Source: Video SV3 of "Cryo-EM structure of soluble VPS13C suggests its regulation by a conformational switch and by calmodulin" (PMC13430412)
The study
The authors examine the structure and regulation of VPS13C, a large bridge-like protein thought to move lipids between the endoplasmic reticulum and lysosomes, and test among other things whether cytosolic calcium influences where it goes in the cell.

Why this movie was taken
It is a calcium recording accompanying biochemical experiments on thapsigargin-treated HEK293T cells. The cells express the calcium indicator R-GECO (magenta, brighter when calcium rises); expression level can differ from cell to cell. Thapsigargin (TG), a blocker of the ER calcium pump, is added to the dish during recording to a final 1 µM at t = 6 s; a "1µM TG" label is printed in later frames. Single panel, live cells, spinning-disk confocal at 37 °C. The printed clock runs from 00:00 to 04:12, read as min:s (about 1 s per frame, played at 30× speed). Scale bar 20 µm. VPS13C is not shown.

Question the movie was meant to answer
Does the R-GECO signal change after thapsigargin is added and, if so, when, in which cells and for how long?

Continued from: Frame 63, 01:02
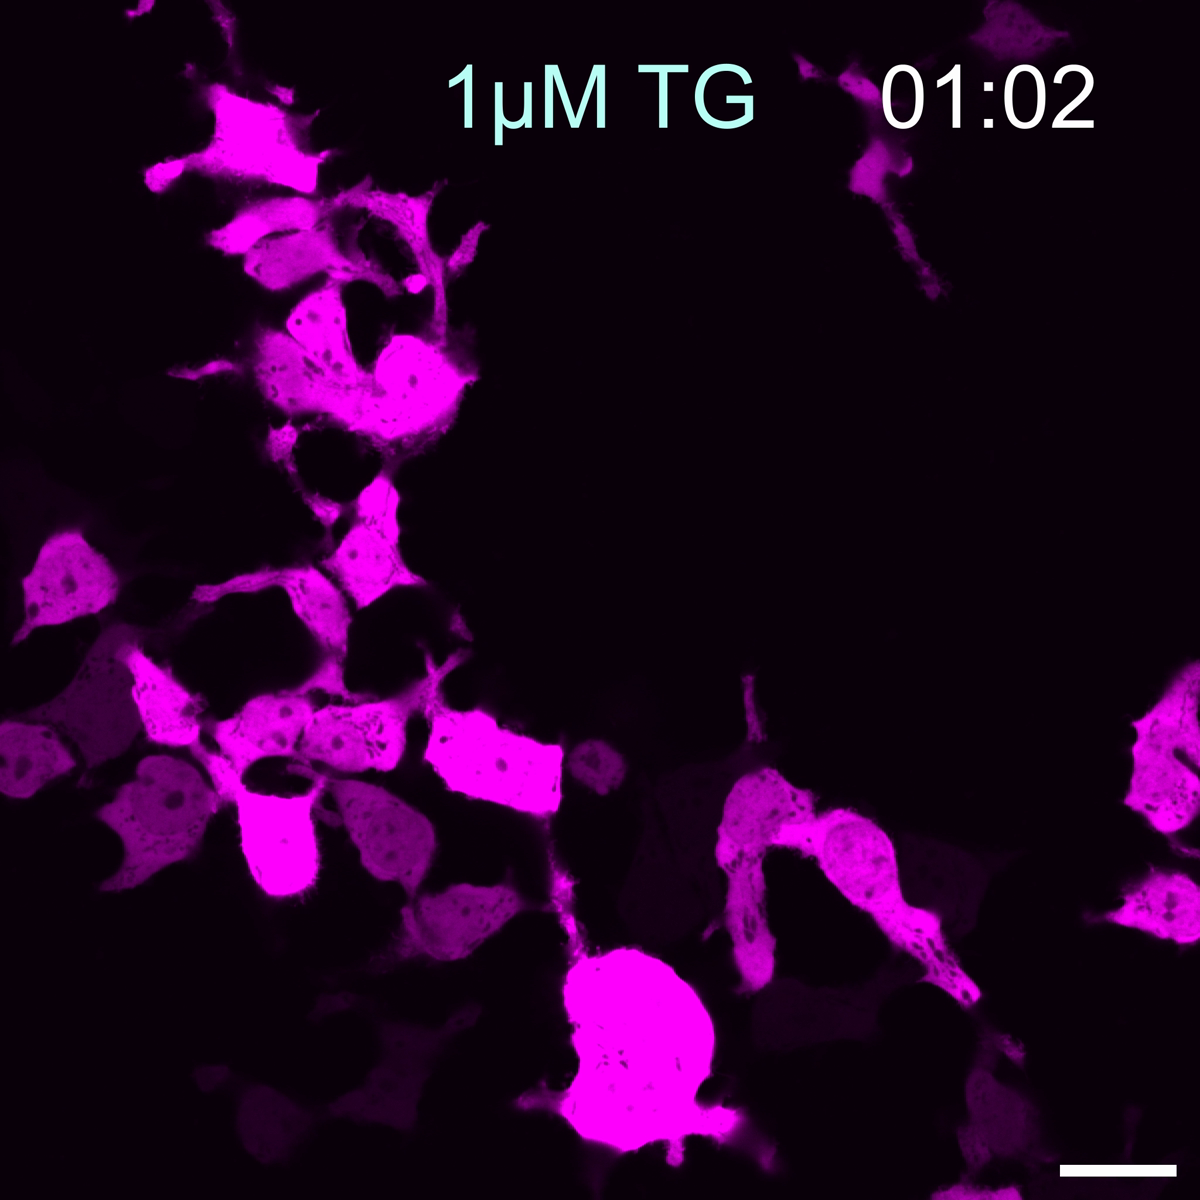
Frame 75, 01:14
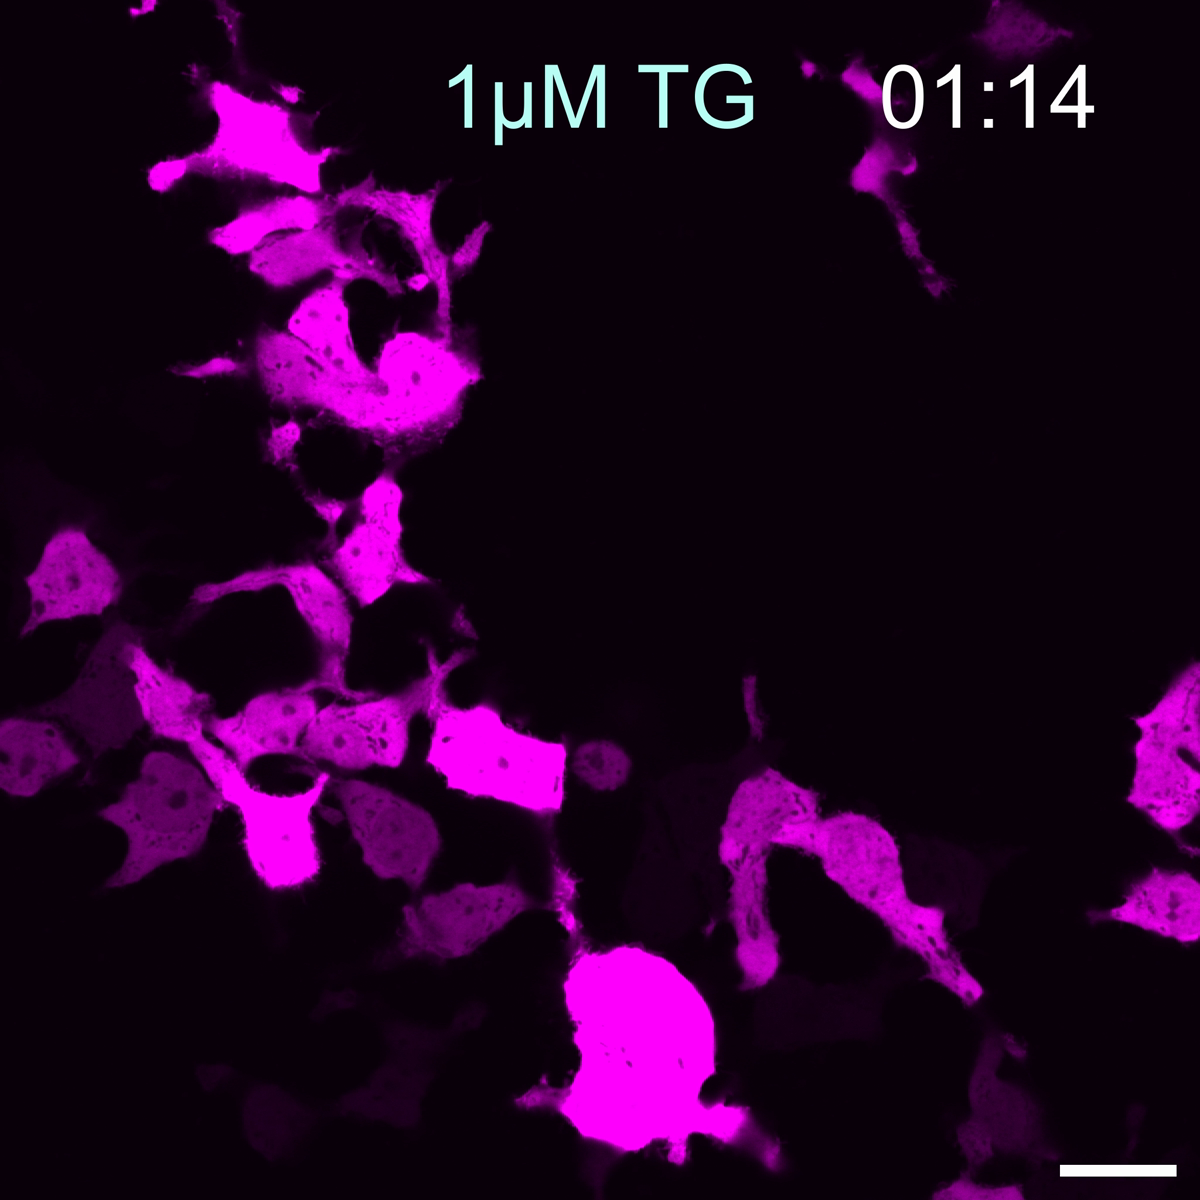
The population is now split between clearing calcium and still accumulating it, a little over a minute after thapsigargin. The small early leader, the forked pair's right-hand member, the dim neighbours of the spot-bearing cell and the mid-bright lower cluster all lose R-GECO signal, so export is winning in most of the unclipped cells. With SERCA presumably blocked, they are probably losing calcium across the plasma membrane rather than refilling the ER.

Others have not turned. The triangular cell reaches the display maximum over parts of its body and holds there, and the elongated isolated cell and the cell just below the topmost one are still rising. The rectangular cell and rounded pair stay clipped, so whether their calcium is steady is hidden; Orai entry could help sustain it.

The spot-bearing cell changes shape as well. From about 01:05 its upper margin becomes concave between two arms and its body narrows by roughly a tenth, while the cells on either side keep their outlines. A contraction of its cortex, pulling the body in between anchored points, would look like this; in other cells thapsigargin's calcium rise has been linked to actin cortex contraction (PMC9913253). A local change of optical section is not excluded.

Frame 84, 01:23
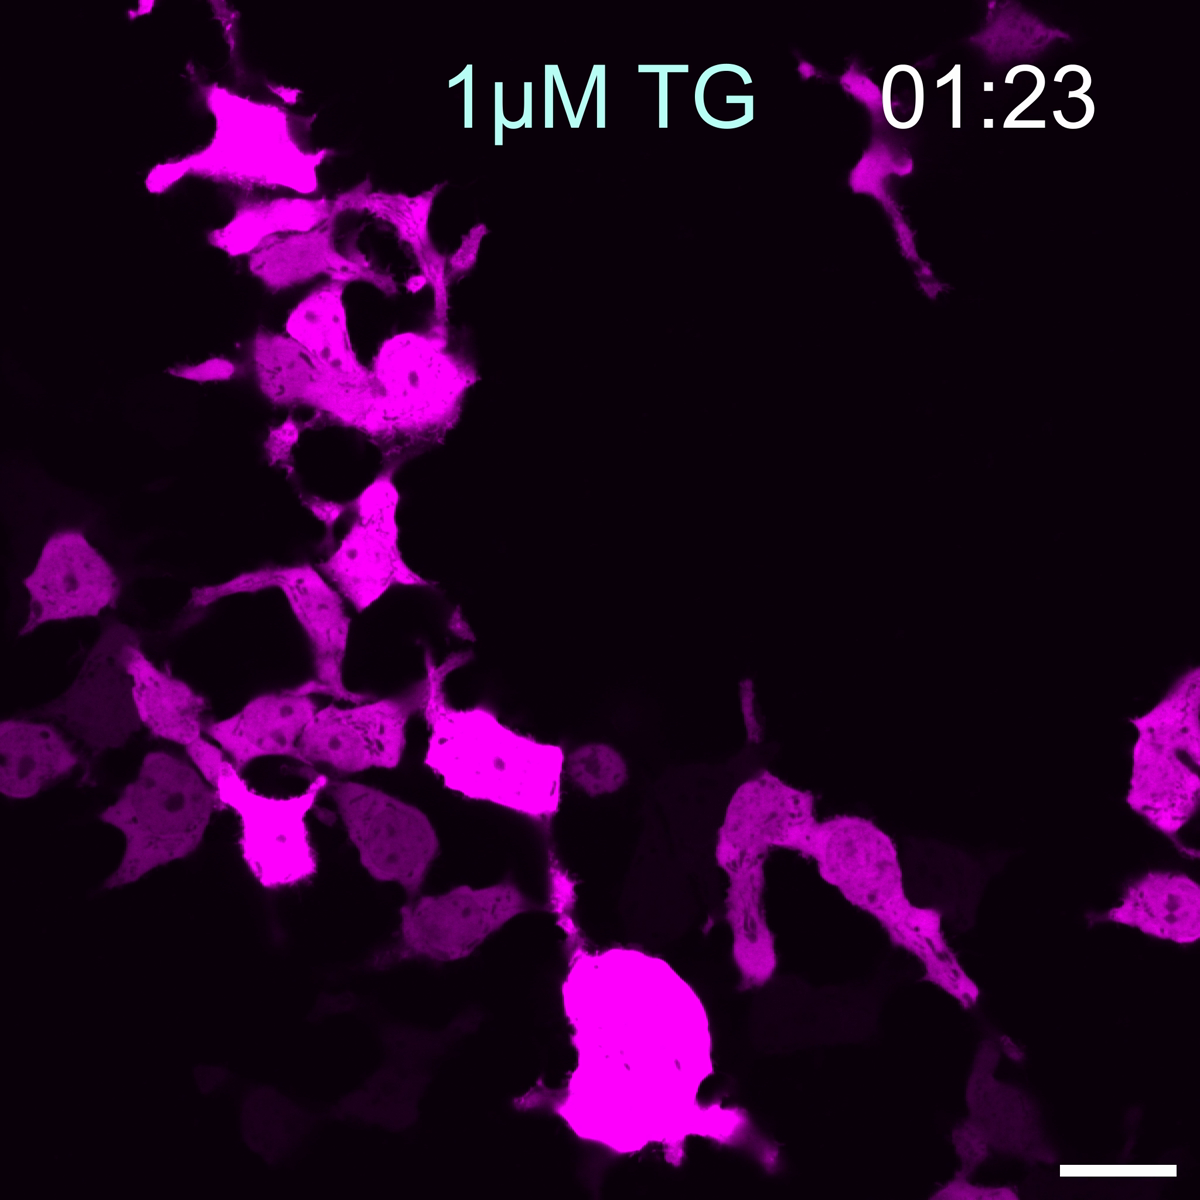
Most cells are past their calcium peak about 77 seconds after thapsigargin, as plasma-membrane export probably overtakes ER leak. The small early leader, the forked pair and the mid-bright lower cluster fall clearly, losing roughly a tenth to a sixth of their R-GECO signal in these nine seconds. The small leader now sits at the level of its mid-bright neighbours. The spot-bearing cell, clipped for some 40 seconds, shows its nucleolus more distinctly and is a little less clipped, which suggests that it is leaving its peak, although most of its body remains near the display maximum. Its arms persist and its body keeps narrowing.

The triangular cell holds near its ceiling, and the rectangular cell, topmost cell and rounded pair stay clipped, so they could be holding or already falling unseen. The two isolated cells away from the clusters run late: the elongated one is still rising, at about three times its start, and the polygonal one, almost unmoved for the first minute, is now clearly brightening. That opposite trend argues against bleaching or focus as the cause of the general fall. The staggered decline mirrors the staggered rise, as expected if each cell handles its own store, and no cell shows a second rise.

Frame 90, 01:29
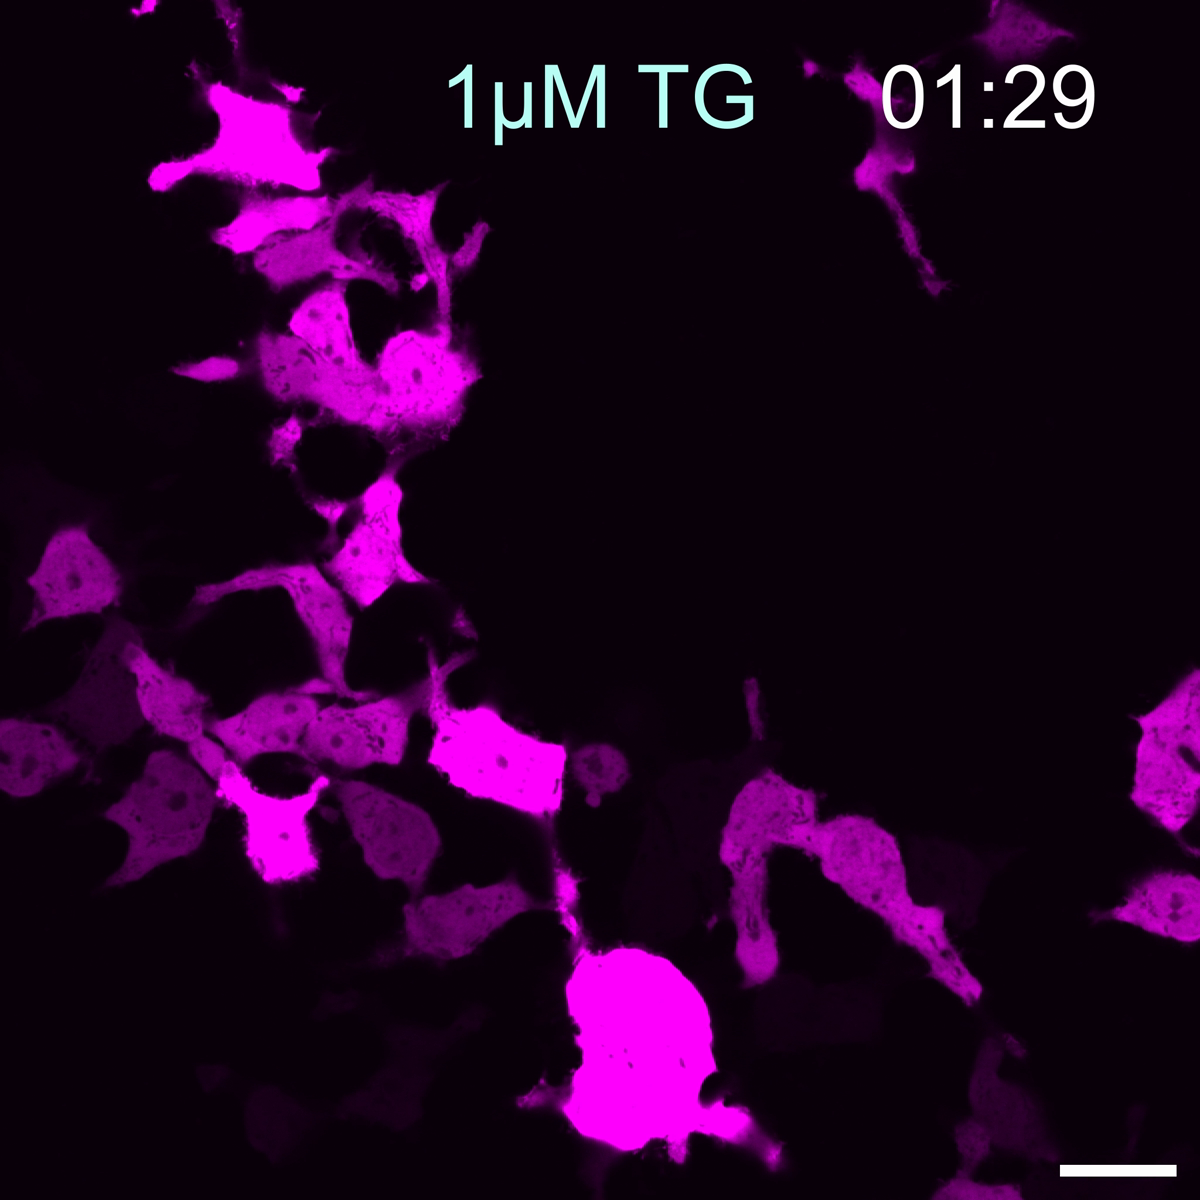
Most cells continue their turn from calcium build-up to clearance, about 83 seconds after thapsigargin, and none shows a second rise. The right-hand cell of the upper cluster joins the decline, as R-GECO falls below the display maximum over much of its body and internal texture returns around its nucleus. The triangular cell now dims too, so it has turned over. The small early leader and the forked pair's right-hand member lose a further tenth or so, and the mid-bright lower cluster also falls. The elongated isolated cell has just passed its late peak.

The polygonal isolated cell is the exception: its signal is still creeping upward more than 80 seconds after the drug, so not every cell has entered clearance. These declines are slower than the steep rises, as expected if plasma-membrane pumps must work against a residual ER leak and perhaps Orai entry. The rectangular cell, topmost cell and rounded pair remain largely clipped, so their course is still hidden. Drift and bleaching may add a little to the dimming, but they do not explain its size or the opposite trend in the isolated cell.

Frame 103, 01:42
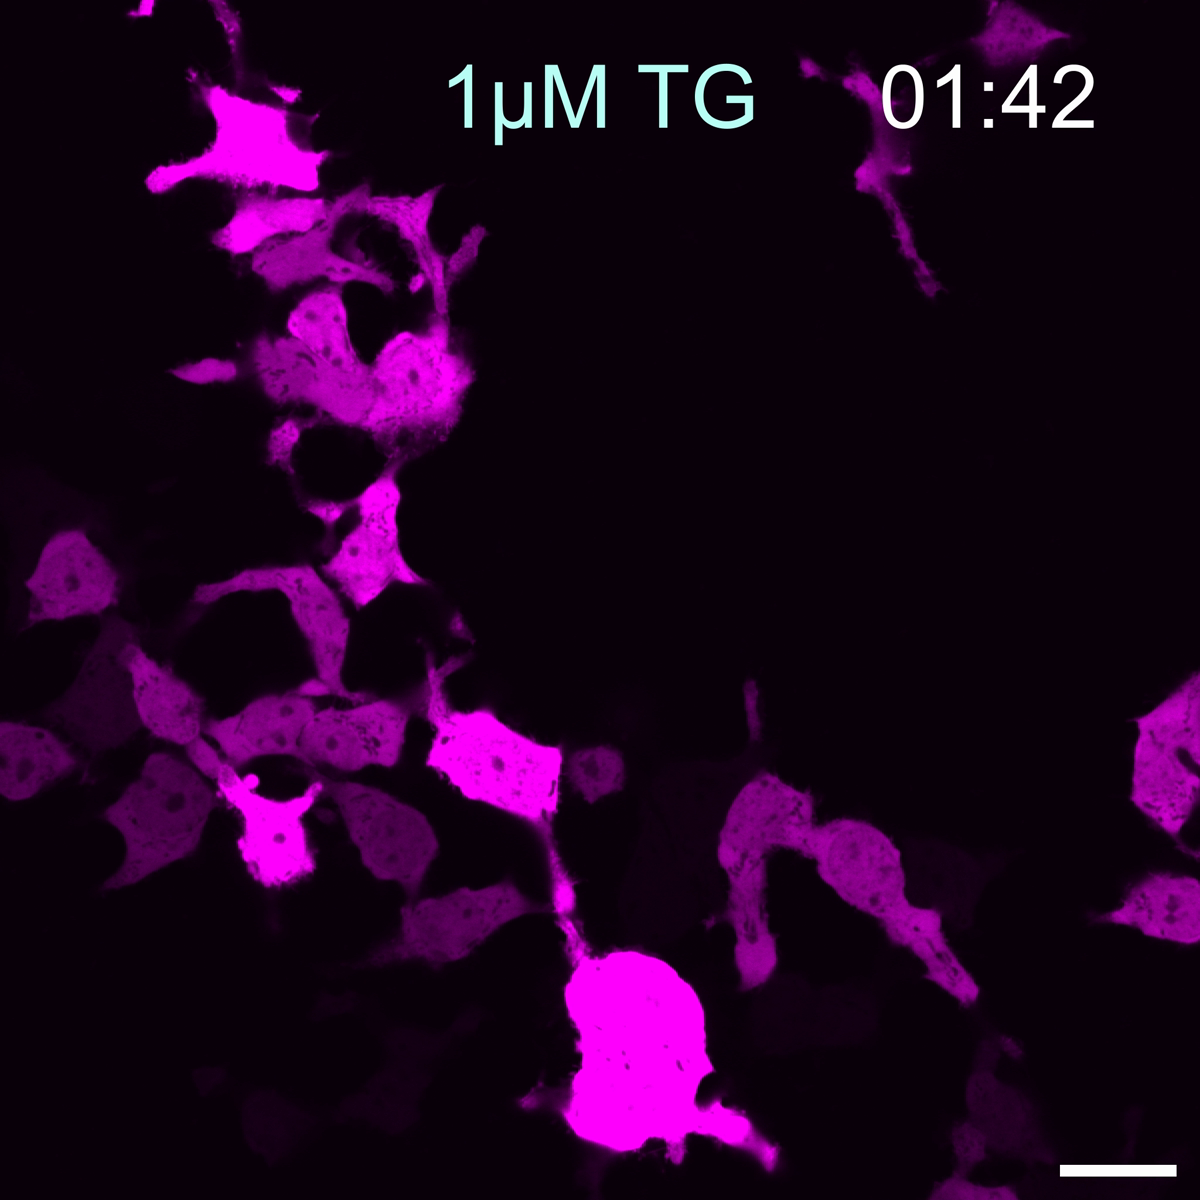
The cells are mostly in calcium clearance now, about 96 seconds after thapsigargin, and the strongly loaded ones are joining. The rectangular cell, clipped since about 01:02, gradually regains dark organelle profiles and a clearer nucleolus, the first sign that R-GECO is coming off its ceiling there. The right-hand cell of the upper cluster and the triangular cell continue to fall. The mid-bright lower cluster has dropped from nearly four times its start to little over twice, and the small early leader has also lost more than half of its increase. The rounded pair shows a few more dark specks but remains almost wholly clipped, as does the topmost cell, so their timing is still unknown.

Export probably exceeds leak plus any Orai entry in these cells, and no second rise appears. The polygonal isolated cell is still going up, to nearly twice its start, so its first response is running more than a minute behind the others; a slower leak or local drug arrival could explain this.

The spot-bearing cell gains a small rounded knob on one arm by 01:31, and it persists. Following the narrowing of its body, a bleb from calcium-driven cortical contraction is plausible, but drift through a curved process could look the same.

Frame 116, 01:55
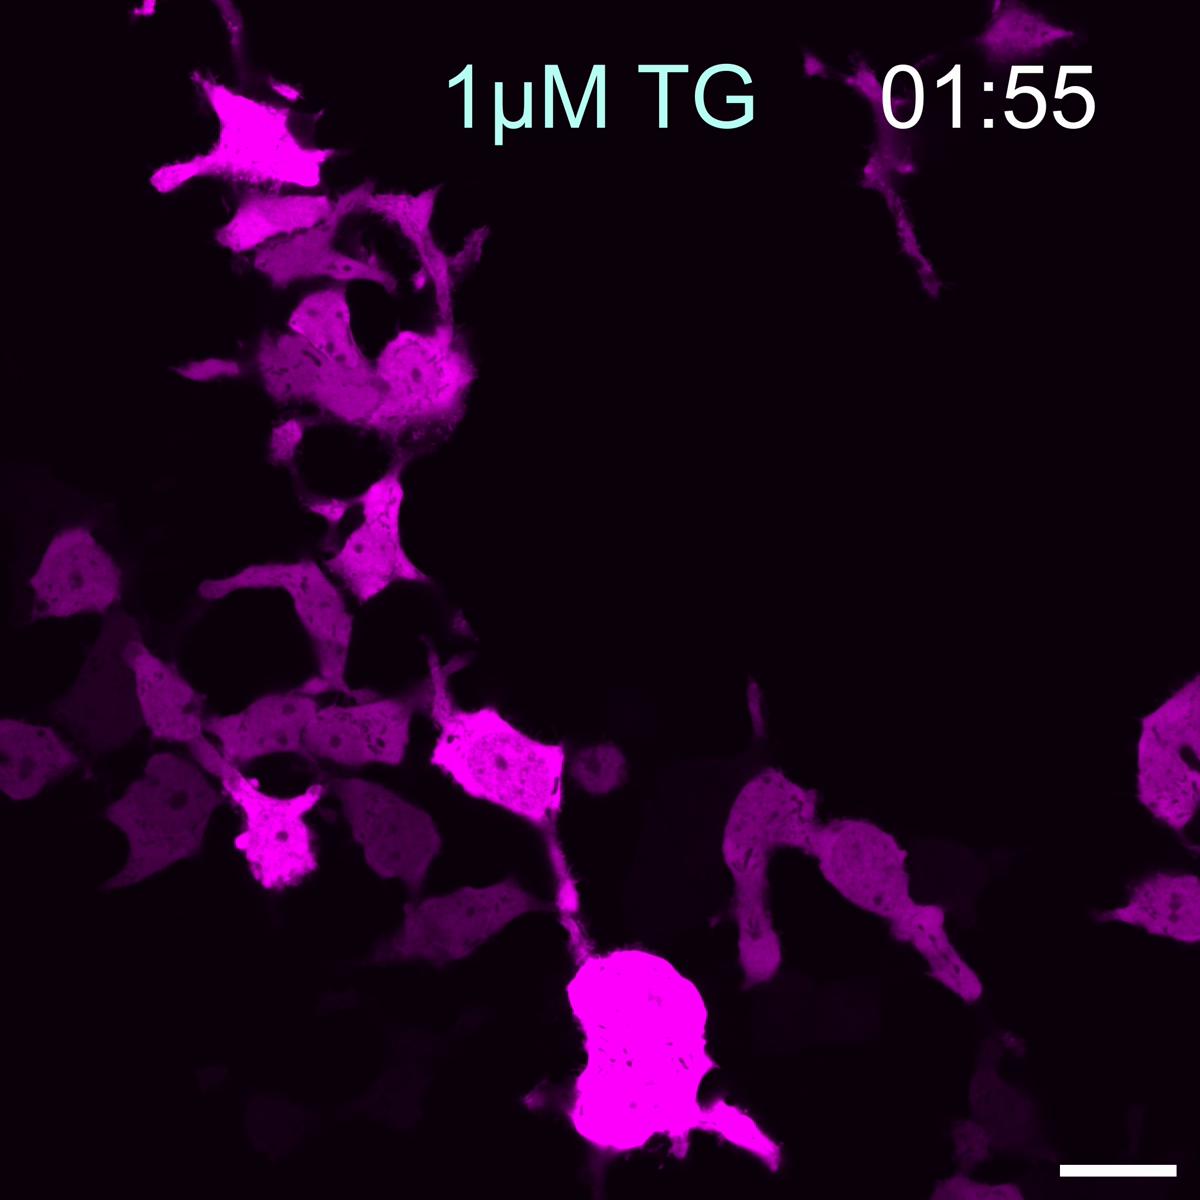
Most cells keep clearing calcium, about 109 seconds after thapsigargin, and the rectangular cell now confirms that it has turned over. Its R-GECO signal falls gradually below the display maximum, so fine organelle texture spreads through the cytoplasm and the nucleus becomes distinguishable again. The spot-bearing cell also regains internal texture, while the triangular cell and the right-hand cell of the upper cluster dim further. With SERCA presumably blocked, plasma-membrane export probably exceeds the remaining ER leak plus any Orai entry; no cell shows a second rise. The polygonal isolated cell alone is still climbing through its first.

The rounded pair shows a few more dark points, possibly nucleoli re-emerging, but it and the topmost cell remain mostly clipped. Their apparently longer plateau may partly reflect high expression: more indicator keeps the display saturated longer, and it also binds calcium, which could slow the transient itself.

The knob on the spot-bearing cell is less prominent, and a small bump now shows on its flank. Blebs that retract and form anew could do this, but the cells have drifted slightly, so a changing optical section remains plausible.

